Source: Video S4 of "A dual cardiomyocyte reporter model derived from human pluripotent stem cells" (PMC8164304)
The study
The authors engineer human H9 pluripotent stem cells to carry mCherry driven by the alpha myosin heavy chain (aMHC) promoter, intended to label atrial cardiomyocytes. They add ASAP2f, a genetically encoded fluorescent voltage indicator, by lentivirus, and differentiate the cells into cardiomyocytes with the GiWi protocol.

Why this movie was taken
It is part of the test of the dual reporter in live cultures on day 29 of differentiation. No drug is mentioned for this movie. The caption, shared by Videos S3 to S5, lists brightfield, ASAP2f and mCherry; the first and last frames of this file are a single green panel, so it is probably the ASAP2f channel alone, but this is not stated. ASAP2f sits at the cell membrane, and its green intensity changes with membrane voltage (ASAP-type indicators generally dim on depolarisation). mCherry is not seen in the two frames checked. There are 139 frames; no frame interval, clock or scale bar is given for the movie.

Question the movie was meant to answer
Does the ASAP2f signal in these cells change over time, and if so, how and where?

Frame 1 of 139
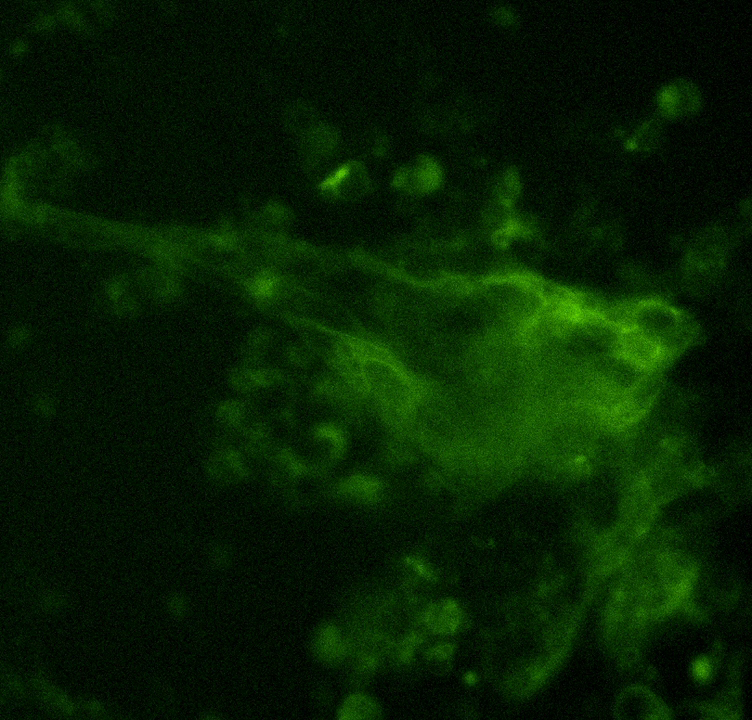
These are cardiomyocytes derived from human pluripotent stem cells, at day 29 of differentiation, when such cells usually beat spontaneously but remain electrically immature. In heart muscle generally, inward sodium and calcium currents depolarise the membrane, calcium entry triggers contraction, potassium currents repolarise it, and gap junctions pass the impulse between neighbours. ASAP2f reports this cycle from the plasma membrane: its voltage-sensing domain shifts with the membrane field and disturbs the attached fluorescent protein, so a firing cell should dim and then recover. The experiment asks whether that happens here, and whether cells fire together.

Most of the ASAP2f signal comes from a broad body that narrows into a long extension. Single-cell borders are blurred here, but brightfield of what appears to be the same field shows a packed mass of many cells, so the body is a cluster. Bright edges and ring-like outlines fit a membrane-bound sensor, while the diffuse glow between them probably mixes membrane seen face-on, out-of-focus light and some internal protein. Rounded cells nearby also carry signal; some may be loosely attached or dying. Uneven brightness probably reflects lentiviral dose and membrane folding as much as voltage, so one frame cannot tell rest from depolarisation. Nor does ASAP2f identify atrial cells, since that was the aMHC-mCherry reporter's job.

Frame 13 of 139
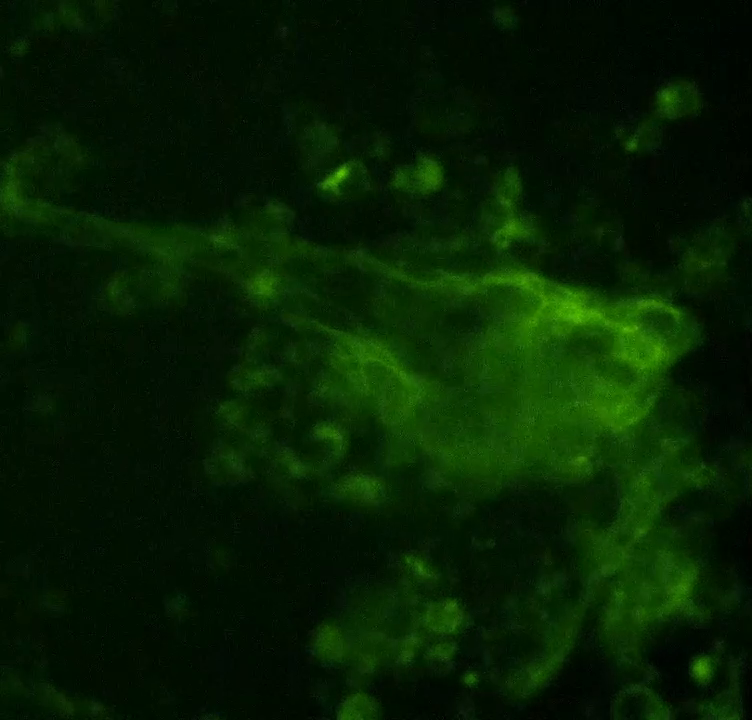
The cardiomyocytes rest and then probably begin to depolarise at the very end of this interval, before any contraction. ASAP2f across the cluster is steady to within a fraction of a percent through about frame 10, then slips by about 1% at frame 12 and 2–3% at frame 13. The interior, upper edge and far end fall together, while the extension's tip, the membrane edges and the ring-like outlines stay in place, so shortening or tissue shift does not explain it.

A dimming shared by still tissue is the direction ASAP2f should take as the membrane depolarises, probably as pacemaker current brings the cells toward threshold and inward sodium and calcium currents start to open. Potassium currents would have held the membrane polarised during the steady stretch before it. The drop is small, perhaps because light from internal or out-of-focus sensor does not follow surface voltage, and compression smooths these opening frames, so its exact size is uncertain. Without a frame interval its speed in seconds is unknown. A further fall followed by contraction would confirm that the cells are firing.

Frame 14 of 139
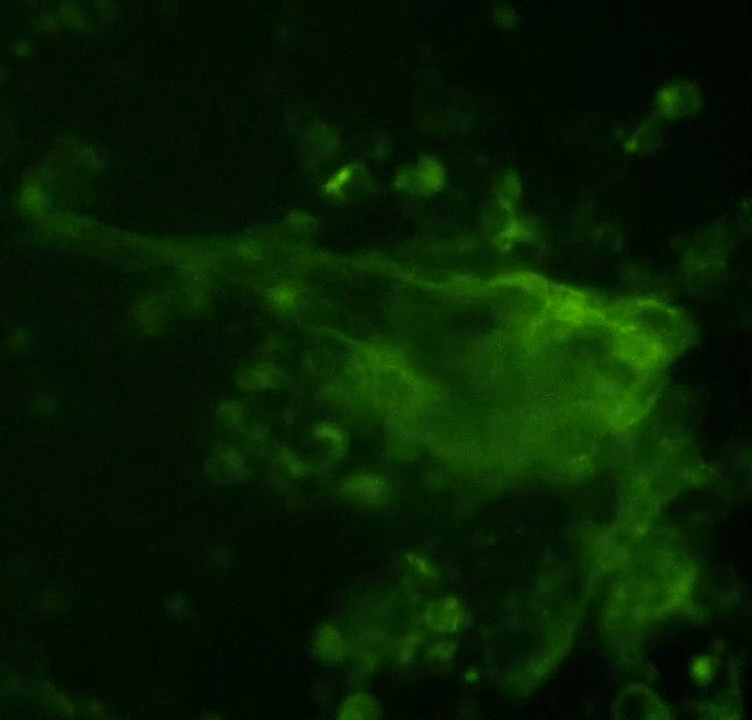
The cardiomyocytes fire and contract: ASAP2f drops sharply across the cluster within one frame step as the long extension is pulled toward it. The cluster's interior falls about 9% below rest and its upper edge and far end about 6–7%, deepening the small dimming that began while the tissue was still. The extension's tip, the bright spot near its base and the faint rounded cells beside it all move inward, while the opposite end of the cluster and many nearby rounded cells stay almost still, which rules out simple stage drift. The extension moves largely as a unit, so most of the shortening probably occurs where it joins the cluster, with the extension towed along.

An action potential has probably opened L-type calcium channels, and calcium has engaged the myofilaments. Part of the dimming could come from movement, which is known to disturb intensity-based voltage signals in contracting cardiomyocytes (PMC8901740). Yet the far end also dims though it shifts little, and compression of the tissue would by itself tend to concentrate the sensor and brighten it. In a separate recording of what appears to be the same cluster, mCherry in the interior does not dim during beats. Depolarisation is therefore the best explanation for the cluster, whereas brightness along the moving extension cannot be read as voltage.

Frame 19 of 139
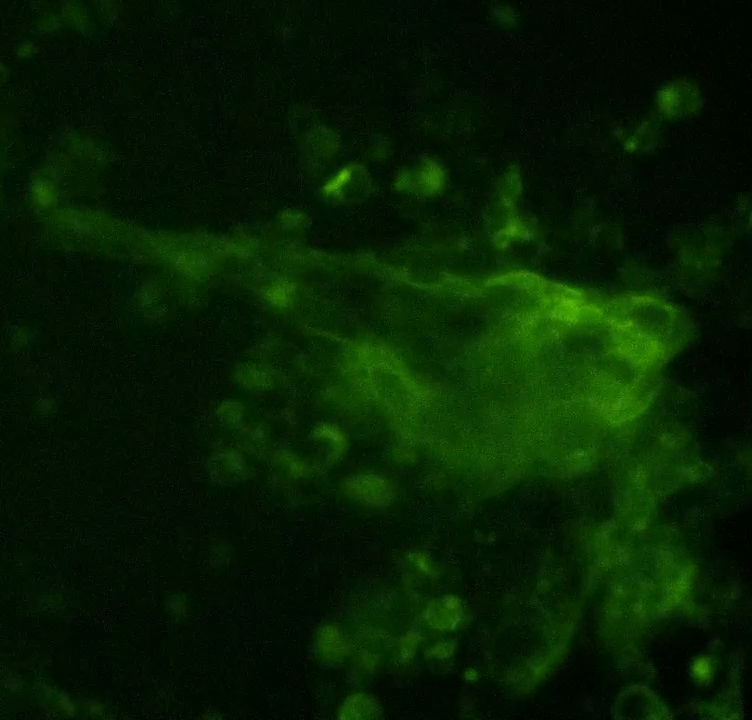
The cardiomyocytes complete the pull and begin to relax. The extension's tip is drawn further toward the cluster, fastest at first, stalls around frames 16–17, then drifts partway back out. The bright spot near the base recoils sooner and already lies outward of its frame 14 position. With the base moving out while the tip still lags, the extension is now shorter and looks thicker. This weakens my earlier view that it is mostly towed: it probably contracts itself, or is passively compressed as the base recoils. In heart muscle, relaxation follows as SERCA and sodium–calcium exchange clear calcium and cross-bridges detach; elastic recoil restores length.

ASAP2f in the cluster's interior stays about 10% below rest through frames 15–17, then has recovered roughly half the loss by frame 19, with the upper edge and far end following. A held depolarisation giving way to repolarisation, as potassium currents outlast calcium current, fits this course, though returning movement contributes an unknown share. The stronger brightening of the extension is probably mostly its shortening and thickening. Several rounded cells away from the extension stay nearly still and show no such dimming.

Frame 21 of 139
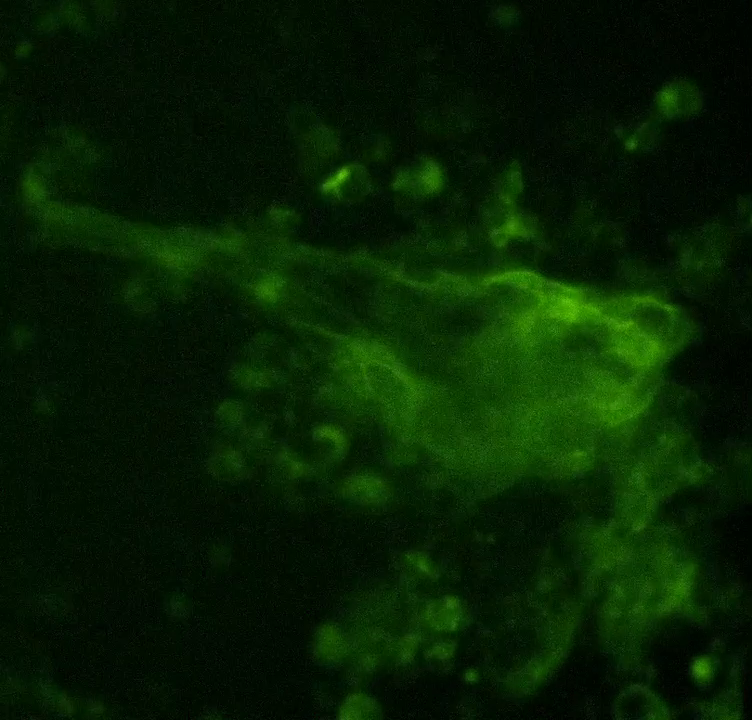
The cardiomyocytes repolarise while they continue to relax. ASAP2f recovers across the cluster together: the interior climbs from about 6% below rest at frame 19 to rest level by frame 21, and the upper edge and far end rise as well. Delayed potassium currents probably bring the membrane back toward its diastolic potential, closing calcium channels so that cytosolic calcium can fall. Because brightness and shape recover at the same time, some of the rise may come from tissue moving back.

The lengthening now comes mainly from the cluster. The bright spot near the extension's base and the faint rounded cells beside it travel outward at a fairly steady pace, and the tip goes with them by about two thirds to three quarters as much, so the extension is carried out while still slightly compressed. The near part of the cluster shifts only slightly and its far end stays put, so the stretch is taken up between them, where the thin strand behind the bright spot looks more drawn out. This revives the towing idea for this phase without excluding the extension's own earlier shortening. Stored elastic tension probably pulls the tissue back as cross-bridges detach; a tug from the extension's outer attachment could contribute.

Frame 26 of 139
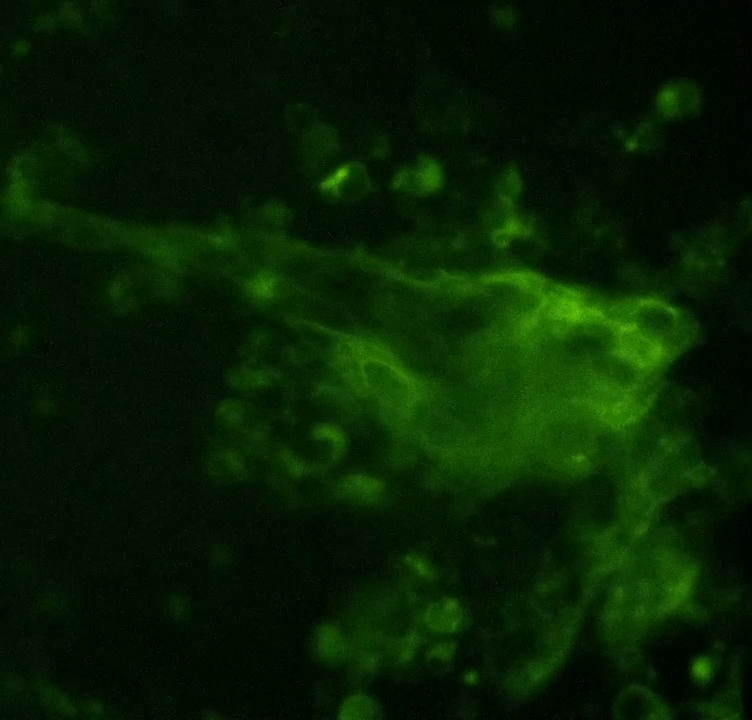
The cardiomyocytes finish most of their relaxation, and the last of the lengthening happens within the extension itself. The bright spot near its base moves slightly outward at first and then holds, while the tip keeps travelling until about frame 24 and nearly stops by frames 25–26. The faint rounded cell beneath the extension is carried outward with it, and the cluster barely shifts. The extension is therefore not just a passenger: it re-lengthens after its base has settled, which supports its having been shortened earlier, actively or by compression. The slowing fits tissue nearing its resting length as the last cross-bridges detach and elastic tension runs down.

ASAP2f in the cluster rises past its pre-beat level and is about 2–3% above it by frame 26, in the interior, upper edge and far end alike. With movement almost over, this fits a membrane that has repolarised to its most negative diastolic voltage, more negative than just before the beat. The extension does the opposite, dimming as it thins, so its brightness earlier was probably mostly thickness. The two regions thus separate a voltage-like signal in the cluster from a shape signal in the extension.

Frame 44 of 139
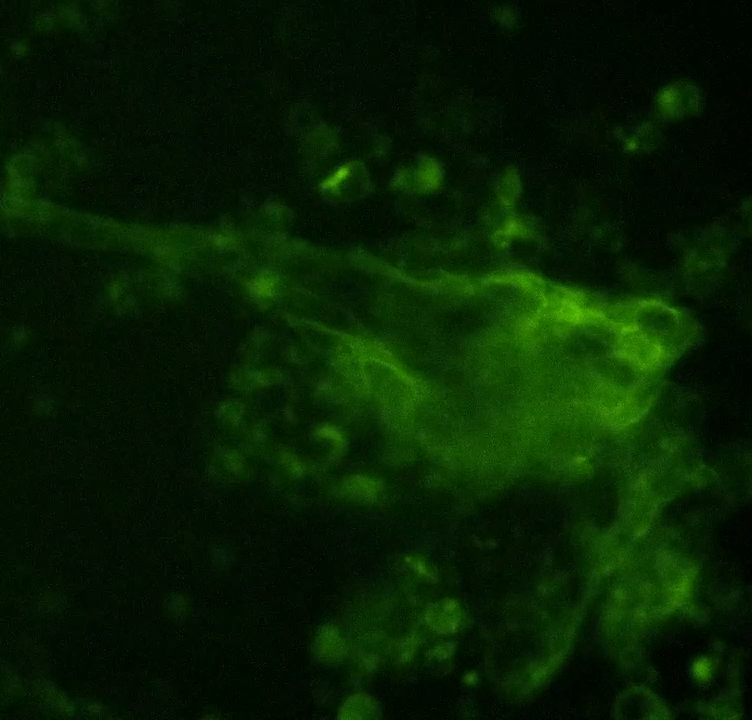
The cardiomyocytes rest mechanically while their membrane probably begins to depolarise slowly. The bright spot at the base of the extension and the outline of the cluster hold their places, and the tip shows at most a slight final outward settling. Contraction and most of the relaxation took about 12 frames (14 to 26), and the pause has now lasted longer than that, so the next beat comes at least 30 frames after the last one began.

ASAP2f in the cluster is highest soon after the beat, then declines gently, by about 1.5–2% between frames 26 and 44, beneath small frame-to-frame flicker. That is the direction expected from diastolic depolarisation: stem cell-derived cardiomyocytes generally have too little inward-rectifier potassium current to hold the resting potential firmly, which favours spontaneous depolarisation between beats (PMC3396384). Bleaching could produce a similar slow loss, and several rounded cells also fade a little, so this stretch alone cannot separate them. If the decline is voltage, it should steepen before the next beat and reset after it, which bleaching should not do.

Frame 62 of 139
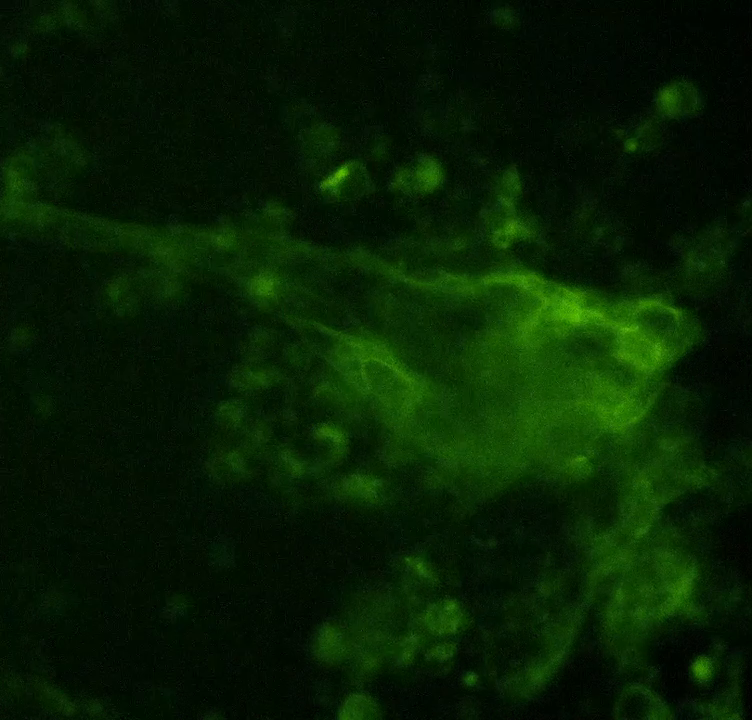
The cardiomyocytes stay mechanically at rest while ASAP2f in the cluster keeps sinking. The extension's tip, the bright spot at its base and the cluster's edges all keep their places, so the next beat comes at least 48 frames after the contraction at frame 14 began. A beat like that one, about 12 frames from pull to near-full recovery, would have shown up here. Contraction therefore fills at most about a quarter of the cycle, if the rhythm is regular, which one beat cannot establish.

Beneath an alternating flicker, the interior and upper edge lose about another 2.5% between frames 44 and 62, roughly twice the loss in nearby rounded-cell groups. The excess fits a slow diastolic depolarisation shared by the cluster, as weak resting potassium current lets pacemaker currents carry the membrane toward threshold; some bleaching is probably mixed in. With movement absent, shape change is an unlikely cause. The tissue could instead be following an impulse from cells elsewhere, but a gradual drop before firing favours some pacemaking within the cluster.

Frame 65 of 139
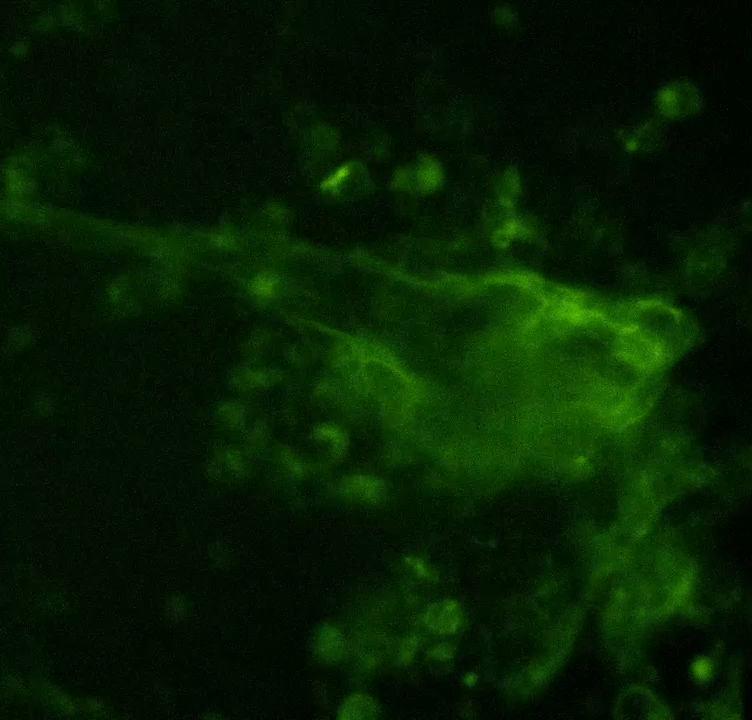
The cardiomyocytes depolarise ahead of a beat, although they have not yet shortened. ASAP2f in the cluster's interior falls in steps over frames 63, 64 and 65, ending about 5% below its frame 62 level; the upper edge and far end fall 4–5% and the extension is dimmer too. The extension's tip, the bright spot at its base and the cluster's edges hold their positions throughout. Several rounded cells nearby, including the bright ones above the cluster, change less, which argues against a loss of light over the whole field.

An accelerating drop shared by the cluster without displacement is what an action potential should give if it has begun before the tissue pulls: slow diastolic depolarisation reaches threshold and inward currents take over. In heart muscle generally, contraction lags depolarisation while calcium enters, triggers further release from the sarcoplasmic reticulum and engages the myofilaments. The drop is many times the flicker seen at rest, and it resembles the smaller dimming at frames 12–13 before the first beat. Contraction should follow within a frame or two.

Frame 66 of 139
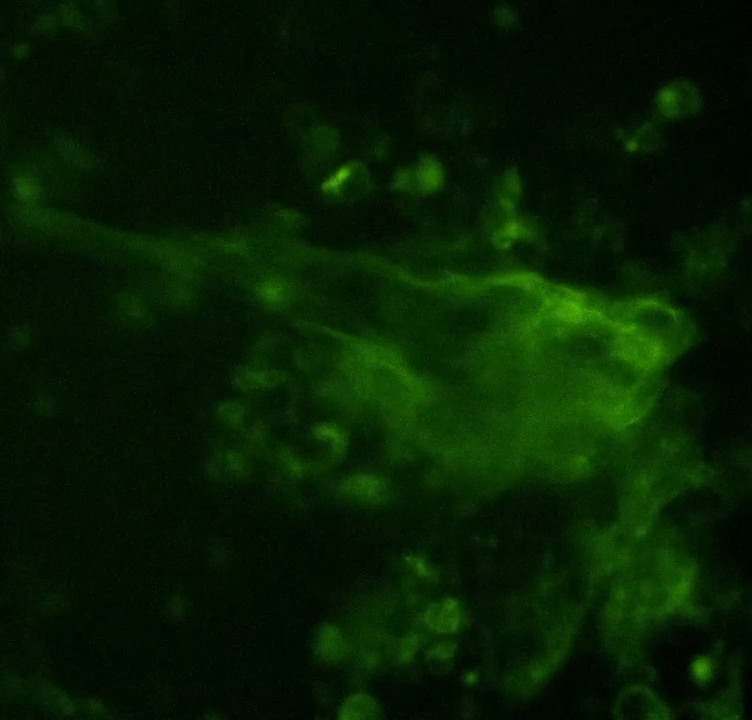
The cardiomyocytes beat again, about 52 frames after the previous contraction began. In one frame step the extension's tip, the bright spot near its base and the faint rounded cells beside it move toward the cluster and slightly downward, while the cluster's far end shifts little and most detached rounded cells stay put. The same region is pulled in a similar direction as at frame 14, so the tissue probably repeats a stereotyped contraction.

ASAP2f dims further rather than rebounding: the cluster's interior, upper edge and far end each lose roughly another 5%, although the far end has hardly moved. Dimming that starts in still tissue and deepens as shortening begins makes an action potential the best explanation, with calcium influx and release then engaging the myofilaments. It repeats the order of the first beat, where a smaller drop also preceded movement. Movement now adds to the brightness changes, especially along the blurred extension, so the size of the voltage response cannot be read directly. Recovery during relaxation would complete the cycle.

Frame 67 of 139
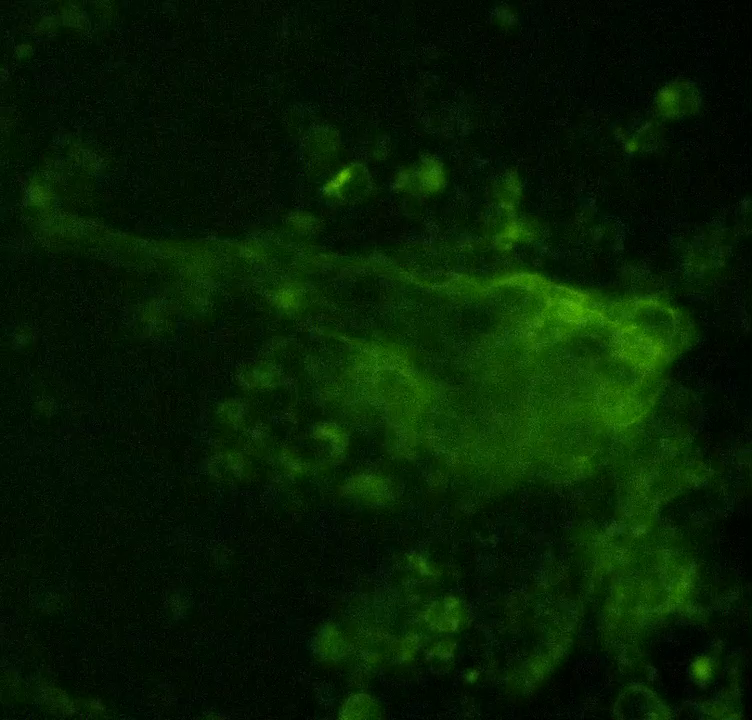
The cardiomyocytes keep shortening, and in this step the pull comes from the cluster side of the extension. The tip, the bright spot near the base and the faint rounded cells beside the extension all travel inward and slightly downward by similar distances, the base at least as far as the tip. The extension is therefore mainly towed, with little shortening of its own. Movement fades across the near part of the cluster and is almost absent at its far end, so the shortening lies between a fairly anchored end and the base. Cells under the cluster shift only slightly, as if loosely coupled to it.

Cytosolic calcium is probably still high, keeping cross-bridges cycling. ASAP2f in the cluster's interior reaches its lowest level, about 11% below that of frame 62, while the far end and upper edge have just begun to recover. This places the electrical trough before the mechanical peak, since the tissue is still being pulled in. Sustained depolarisation on an action potential plateau would fit, though contraction now also alters thickness and focus.

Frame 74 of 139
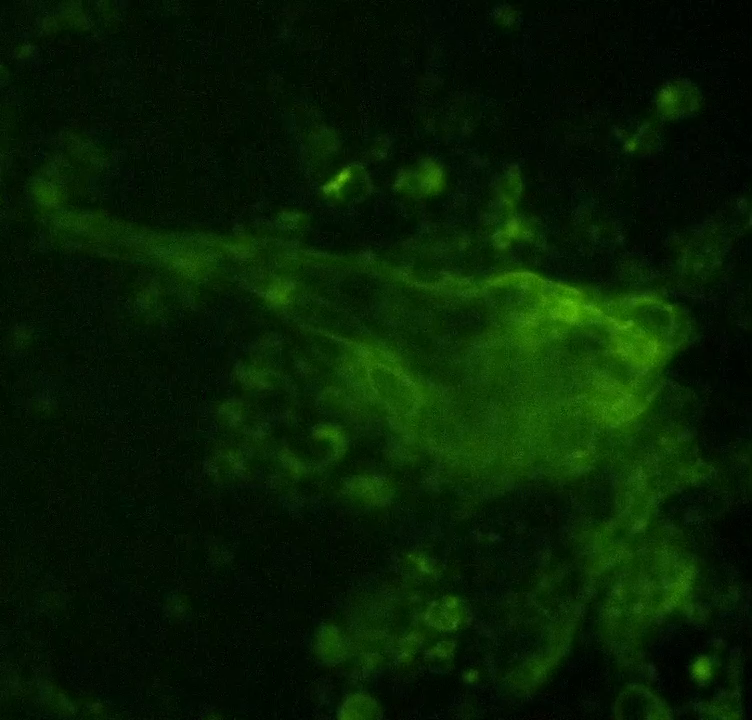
The cardiomyocytes reach peak contraction at about frames 69–71 and then begin to relax, repeating the sequence of the first beat. The extension's base and tip are both pulled inward at first. The bright spot at the base then recoils and by frame 74 lies outward of its frame 67 position, while the tip has barely started back. With its two ends brought closer together, the extension is shorter and looks thicker. My towing account at frame 67 therefore fits only the early pull; later the extension either contracts itself or is compressed by the recoiling cluster. Cytosolic calcium is probably falling and the cluster's cross-bridges are releasing first.

ASAP2f recovers across the cluster, slowly at first and faster from frame 71: the interior has regained more than half of its loss by frame 74, and the upper edge and far end also rise. A plateau giving way to repolarisation as potassium currents prevail would produce this, and detached rounded cells change little. Brightening of the extension is less informative because it has thickened. The cluster's recovery runs in parallel with relaxation, so brightness once movement stops will be the cleaner test.

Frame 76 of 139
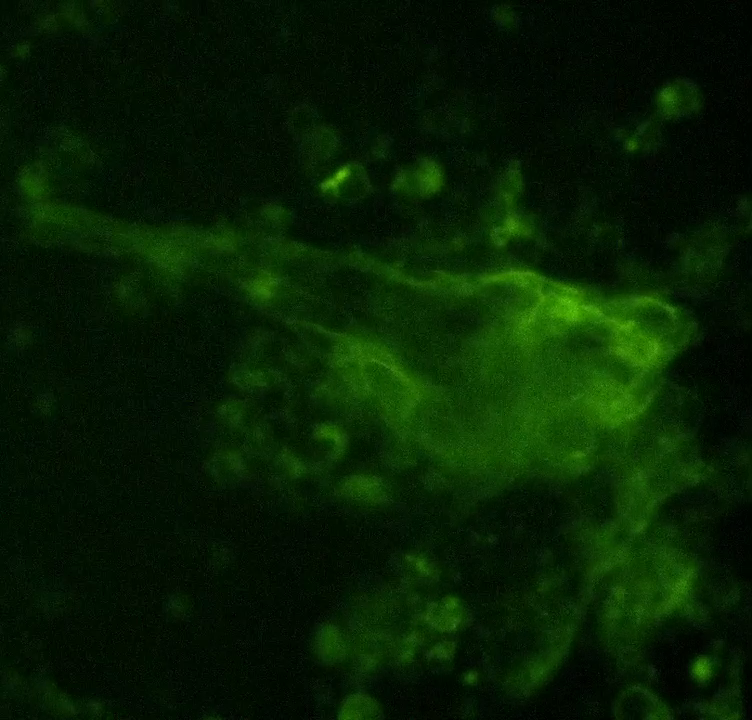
The cardiomyocytes are now relaxing quickly, and the whole extension is carried outward. The tip lags in the first step, then speeds up to match the bright spot at its base. The middle of the extension and the faint rounded cell beneath it travel farthest, so the inner part is re-lengthening while the outer part is still slightly compressed. The near, lower edge of the cluster follows outward, but its far end stays fixed, so the cluster supplies much of the stretch. Cross-bridges are probably detaching as calcium is cleared, letting stored elastic tension restore length.

This beat resembles the first but lasts longer: ten frames after it began the tip is still moving fast, whereas then it had nearly stopped. ASAP2f dimming is longer too, about 8 frames at half its depth against about 6 in the first beat. A longer action potential, with calcium entry kept up for longer, would explain both, unless frame timing is uneven.

ASAP2f keeps brightening at frames 75 and 76, and the cluster's interior returns to its pre-beat level while its far end approaches it. Repolarisation therefore appears nearly complete, with movement still contributing something.

